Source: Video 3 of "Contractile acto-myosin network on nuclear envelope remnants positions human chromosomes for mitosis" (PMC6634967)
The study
The authors use live imaging of human U2OS cells to ask what governs how widely chromosomes are spread in space during early mitosis, and whether the cytoskeleton plays a part. The cells carry cdk1-as, a version of CDK1 that can be blocked by 1NM-PP1; they are held in G2 with the drug and washed to enter mitosis together.

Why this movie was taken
To view F-actin and chromosomes together in the same living cell. No inhibitor treatment is described for this cell other than the synchronisation. Red is mCherry-Lifeact, which marks F-actin; blue is histone H2B-cerulean, which marks chromosomes. The cell also expresses GFP-tubulin, but that channel is not shown. Single panel, widefield microscopy, five z-sections 1.6 µm apart; how many are combined in the movie is not stated. The stated frame interval is 1 min; no clock is printed, and some file frames may be repeats. Scale bar 10 µm.

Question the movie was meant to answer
Where is F-actin relative to the chromosomes in early mitosis, and does their arrangement change over time?

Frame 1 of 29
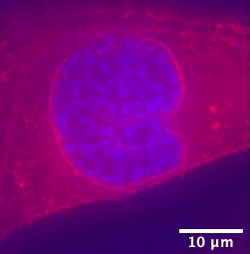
This is a human U2OS cell at the threshold of mitosis, with its genome still packed inside an intact-looking nucleus. Chromosomes normally condense in prophase. The nuclear envelope then breaks down, and spindle microtubules entering the former nuclear space must capture every kinetochore, a search that should be easier if the chromosomes stay close together. F-actin supports the cell cortex and also couples to the nuclear envelope through LINC complexes that span its two membranes; in U2OS cells a LINC-dependent actomyosin network is known to form on the envelope in prophase (PMC13258745). The experiment asks where actin lies relative to the chromosomes as the envelope is lost, and whether the two move together.

The cell is probably in early prophase, just released from the CDK1 block. H2B fills a nucleus about 21 by 24 µm, mottled but not resolved into chromosomes. Lifeact already outlines most of the nuclear surface as a thin rim, follows it into a deep notch on one side, and continues as a short curved streak across the lobe below. The streak is probably actin on an envelope fold that runs in from the notch, seen through overlapping depths. Where the nucleus lies against the cell edge, the rim nearly merges with cortical actin. The cell is still spread. The notch could be where the centrosomes sit, but tubulin is not shown, so that is a guess.

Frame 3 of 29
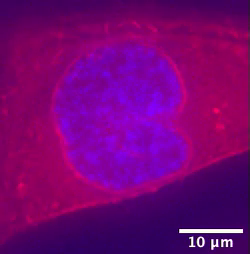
The cell is probably moving further into prophase with its nucleus still enclosed. H2B looks slightly coarser, with brighter clumps separated by dimmer gaps, as expected if condensin is starting to compact the chromatin, but no individual chromosomes are resolved. A chromatin-poor pocket near the notch is less distinct. It may have been a nucleolus, since nucleoli disassemble in prophase, or the place where the envelope fold displaces chromatin, and a small focus change could also hide it.

The Lifeact rim still follows the nuclear edge, the notch and the fold, and it stays with the nucleus as that shifts by about 1 µm. This fits F-actin attached to or lying very close to the envelope, though so small a shift cannot prove coupling. The chromosome territory is at most about 4% smaller in projected area. On the side opposite the nearby cell edge, the cell margin has already drawn in by 1–2.5 µm and its actin bundles have rearranged, probably the start of adhesion loss before rounding. Rounding likewise starts in early prophase in HeLa cells (PMC3763371).

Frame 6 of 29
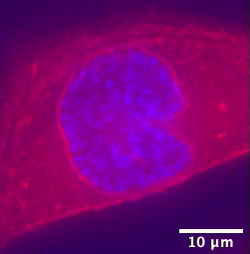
The cell has begun to round up: its free margin on the side away from the straight cortex has retreated toward the nucleus by several micrometres, confirming the earlier hint of withdrawal. In other cells, mitotic entry loosens focal adhesions while RhoA-driven myosin contraction stiffens the cortex, and that probably happens here. Short actin bundles are left in the narrowing cytoplasm, and longer ones now arch alongside the nucleus. The opposite cortex remains straight, so rounding is uneven so far.

Chromatin continues to condense, with H2B gathered into more distinct clumps, though individual chromosomes are still unresolved. The Lifeact rim remains thin and mostly continuous, tight against the chromatin and along the notch, whose mouth has become more wedge-shaped. Both suggest the envelope is still intact. The nucleus moved just under a micrometre, but cytoplasmic spots and the cell edge moved partly with it, so this is weak evidence of actin coupling. Its outline shrank only slightly, perhaps from reshaping or focus.

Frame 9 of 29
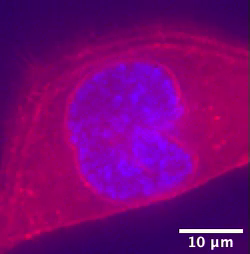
The cell keeps rounding while its nucleus stays in prophase. Its curved free margin has retreated roughly another 2 µm, leaving faint thin strands outside that are probably retraction fibres. Actin bundles behind it now run as clearer parallel arcs, as expected if contractile cortex is replacing adhesion-anchored fibres. The straight cortex, cytoplasmic spots and nucleus all shifted the same way by about 1–2 µm, so most of the nuclear movement is whole-cell movement and says little about actin-envelope coupling.

H2B is gathered into finer, sharper clumps, suggesting continued condensation without resolved chromosomes. The Lifeact rim still encloses the chromatin but has become frayed at the upper lip of the notch and indistinct along the face just inside it, so the envelope or its actin may be changing there first. The curved streak across the lower lobe, present from the start, has grown longer and sharper. It is probably actin along a deepening envelope fold seen face-on or through overlapping depths, rather than filaments among the chromosomes. The nucleus is about 1 µm narrower. Lifeact is still excluded from the chromatin at least as strongly as before, so the envelope as a whole probably remains closed.

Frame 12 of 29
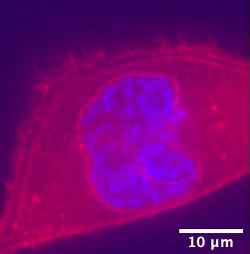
The nuclear envelope has probably begun to open at the notch, so the cell may be passing from late prophase into prometaphase. Three changes come together. The Lifeact rim now breaks off at the notch; a small H2B knob projects past its free end; and Lifeact haze among the chromatin rises by about a tenth, slightly more than in the surrounding cytoplasm. An opened envelope would let free probe in and chromatin out. In a matching cell from this study, Lifeact haze also rose as tubulin entered the nucleus. Rounding also thickens the cell and adds out-of-focus haze, and there is no envelope marker, so the opening is likely rather than established.

Elsewhere the actin rim stays bright and continuous. The chromosome territory shrank faster than before: about 11% in projected area, and over 1 µm in both width and length. The upper lobe flattened toward the free margin, and rim and chromatin on that side moved inward together by about 2 µm. Contraction of the actin shell could cause this, but the straight cortex also shifted by about 2 µm and the free margin retreated by 2–3 µm, so whole-cell movement and rounding contribute.

The internal streak has lengthened into an arc reaching the rim of the lower lobe, as expected for a deepening fold. Short spiky strands outside the cortical arcs are probably retraction fibres.

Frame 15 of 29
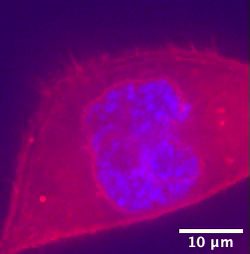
The cell continues what is probably the passage into prometaphase, and it keeps condensing its chromosomes. H2B is now in more compact, better separated clumps, many near the nuclear edge, around a more distinct chromatin-poor patch in the lower lobe. Lifeact among the chromatin has crept up again toward the level of the cytoplasm on the free-margin side, as expected if probe is entering through the gap at the notch, though haze from above or below the nucleus adds to it.

The actin rim nevertheless remains bright and almost continuous around both lobes, missing mainly at the notch, so F-actin is holding its shell while the envelope is probably opening. The internal arc has lengthened and now closes with the rim to outline the outer lobe, which stays the darkest part of the lower nucleus; actin along the fold may be partitioning it. The H2B knob persists, with the end of the rim along its base, so it is a lasting bulge.

Rim and chromatin facing the free margin moved inward by about 1 µm while the opposite side hardly moved, so the territory narrowed by nearly 1 µm. The retreating margin moved a similar distance, so rounding and shell contraction cannot be separated. Cortical arcs at that margin became less distinct.

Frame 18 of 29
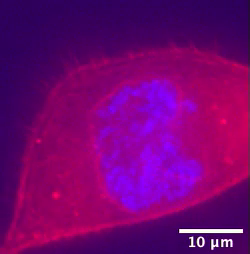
The cell is probably now in prometaphase. H2B forms thicker, partly separated rod-like bodies with wider gaps, and Lifeact haze among them is close to the level of the cytoplasm on the free-margin side. The H2B knob extends about 3 µm beyond the Lifeact line beside the notch yet stays joined to the main mass by a thin bridge, so it is probably a chromosome arm pushed out where the envelope has opened. Out-of-focus cytoplasm still contributes to the haze, and no envelope marker is shown.

The Lifeact rim has weakened by roughly a third but still traces much of both lobes, softest at the top and patchy along the middle of the side facing the free margin. F-actin probably remains on envelope remnants, as known for U2OS cells (PMC13258745). The part of the rim inside the outer lobe has faded to a short line.

Rim and chromosomes on the free-margin side moved inward together by about 0.6–1 µm, which fits an actin shell pushing or guiding them. The margin and nearby cytoplasmic spots moved at least as far, and the opposite edge of the lower lobe shifted slightly outward, so the territory as a whole hardly shrank. Most of this movement could be displacement with the rounding cell.

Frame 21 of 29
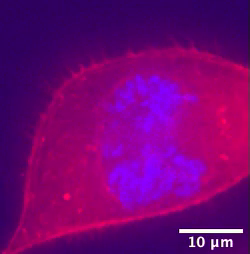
The cell now looks to be in prometaphase, with its chromosomes regrouping rather than simply drawing together. H2B has resolved into short, blunt rods, gathered into two clusters either side of a nearly cleared middle that opens into the notch. Lifeact haze there is close to cytoplasmic level, in keeping with envelope breakdown. Spindle microtubules probably occupy or sweep this space, but tubulin is not shown, and chromosomes could have moved out of focus.

The actin shell has faded markedly but not vanished. A thin loop still outlines the upper cluster, a brighter band runs beside the lower cluster on the free-margin side, and a short fragment remains at the notch-side edge of the lower cluster. Chromosomes facing the free margin shifted inward by about 1 µm, but the top of the upper cluster moved outward by nearly as much, so the territory did not shrink overall. That argues against uniform inward pushing over this interval. Cytoplasmic spots and the retreating margin also moved inward, so rounding still contributes.

The knob has stretched into a thin arm still joined to the upper cluster, so this chromosome has not detached.

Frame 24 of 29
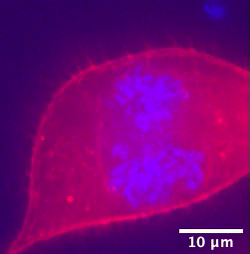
The cell is in prometaphase, and its chromosomes now seem to be moving independently of the remaining actin shell. On the side facing the retreating margin, the small H2B body beside the cleared middle and the edge of the upper cluster moved inward by about 1 µm. The Lifeact band next to them stayed nearly in place, leaving a wider gap. Contact pushing by this band therefore looks unlikely over this interval; kinetochore motors and microtubules probably move these chromosomes, although tubulin is not shown. A cytoplasmic spot and the nearby margin moved inward by about half a micrometre, so rounding may account for part of the shift.

Actin also survives as a short band on the notch side of the lower cluster and as faint traces around the upper cluster, so the shell is now a set of fragments on more than one side of the chromosomes.

The territory narrowed by about 1.5 µm but lengthened slightly as the upper cluster extended outward. The middle is clearer, and no metaphase plate has formed. The knob drew back toward the upper cluster by over 1 µm, as a tethered chromosome arm would. The cortex has become smoother, still bearing fine retraction fibres.

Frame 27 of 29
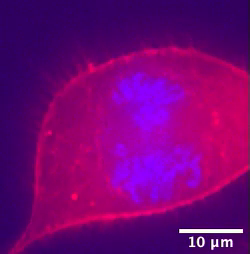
The cell remains in prometaphase, and its two chromosome groups are now drawing in at their outer ends. The upper cluster's outer edge moved toward the middle by about 1 µm, reversing its earlier outward extension, although the cortex above it hardly moved and only short actin traces remain near it. This favours spindle forces, probably motors and microtubules gathering chromosomes, over pushing by the cortex or a continuous shell, though tubulin is not shown and a local push is not excluded. The lower cluster's outer edge moved inward by over half a micrometre, but the adjacent cortex rose similarly, so rounding may contribute there. The territory is about 1.5 µm shorter and slightly narrower, yet the middle stays open and no metaphase plate has formed.

The Lifeact band on the free-margin side is slightly fainter and more broken, while the short notch-side band keeps its contrast. The free-margin band hardly moved while the retreating margin advanced by up to about 1 µm and a nearby cytoplasmic spot by slightly less, so it is not simply carried along by rounding. A tapered tail still anchors one end of the cell, with retraction fibres along the cortex.

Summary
As this cell enters mitosis, it condenses its chromosomes, rounds up and probably opens its nuclear envelope, so that spindle microtubules can reach the kinetochores. The file holds ten distinct images, each repeated, so at the stated 1 min interval it spans about 9 min. At 0 min, Lifeact marked a thin F-actin rim around a notched nucleus about 21 µm wide and 24 µm long, with a streak along an inner fold. Within the first 2 min the free cell margin was retreating, and retraction fibres appeared from about 3 min. By about 4 min (frame 12) the rim had broken at the notch, a chromatin knob projected there, nuclear Lifeact haze rose and the territory shrank by about 11% in projected area. Together these suggest that breakdown began then, although no envelope marker is shown. By 6 min rod-like chromosomes lay in haze close to cytoplasmic level, while a weakening actin shell persisted. From 7 min the chromosomes formed two clusters around a cleared middle and the shell fragmented. By 9 min the territory measured roughly 15 by 21 µm, with no metaphase plate. Spindle forces probably drive this later regrouping; actin's contribution remains unproven.

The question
The movie partly answers it. F-actin lies mainly around the chromosomes, on or near the envelope, and in the cortex (frames 1 and 6). A curved streak crosses the lower lobe from the start, probably on an envelope fold; I saw no convincing filaments among the chromosomes, though widefield haze could hide weak ones. The arrangement does change: the rim opens at the notch by frame 12, stays bright elsewhere through frame 15, weakens by frame 18 and is reduced to fragments on both the free-margin and notch sides by frame 24. Between frames 9 and 18, shell and chromosomes facing the free margin moved inward together, which fits actin pushing or guiding them. Cell rounding occurred simultaneously, however, and by frame 24 chromosomes had moved away from the nearly stationary free-margin band. In other U2OS cells this envelope actomyosin contracts after breakdown and carries the chromosome edge inward, and inhibiting myosin around the nucleus reduces that movement while rounding continues (PMC13258745). One untreated cell, seen in projected area rather than volume, cannot establish cause.

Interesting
1. The two chromosome groups around a cleared middle (frames 21 and 27) may be a cross-section through a chromosome ring around the young spindle. A ring-like prometaphase rosette is known from other human cells (PMC5832872). Confidence is moderate; two separate groups are also possible. The recorded GFP-tubulin channel and a full three-dimensional reconstruction would test this.

2. A chromosome knob protruded where the actin rim broke beside the notch (frames 12–21), then drew back toward its cluster. The envelope may have opened there first, or an arm may have pushed out where actin was sparse. Confidence is moderate that the gap and knob coincide, and low for the cause. Envelope and centrosome markers, with dynein inhibition, could separate these explanations.

3. The cell kept a tapered tail and retraction fibres into prometaphase (frames 21 and 27), so persistent adhesion may make rounding uneven and bias cortical force on the spindle. The tail is clear; its effect is a guess. Imaging paxillin or integrin, cutting the tail by laser, and tracking the spindle would test it.

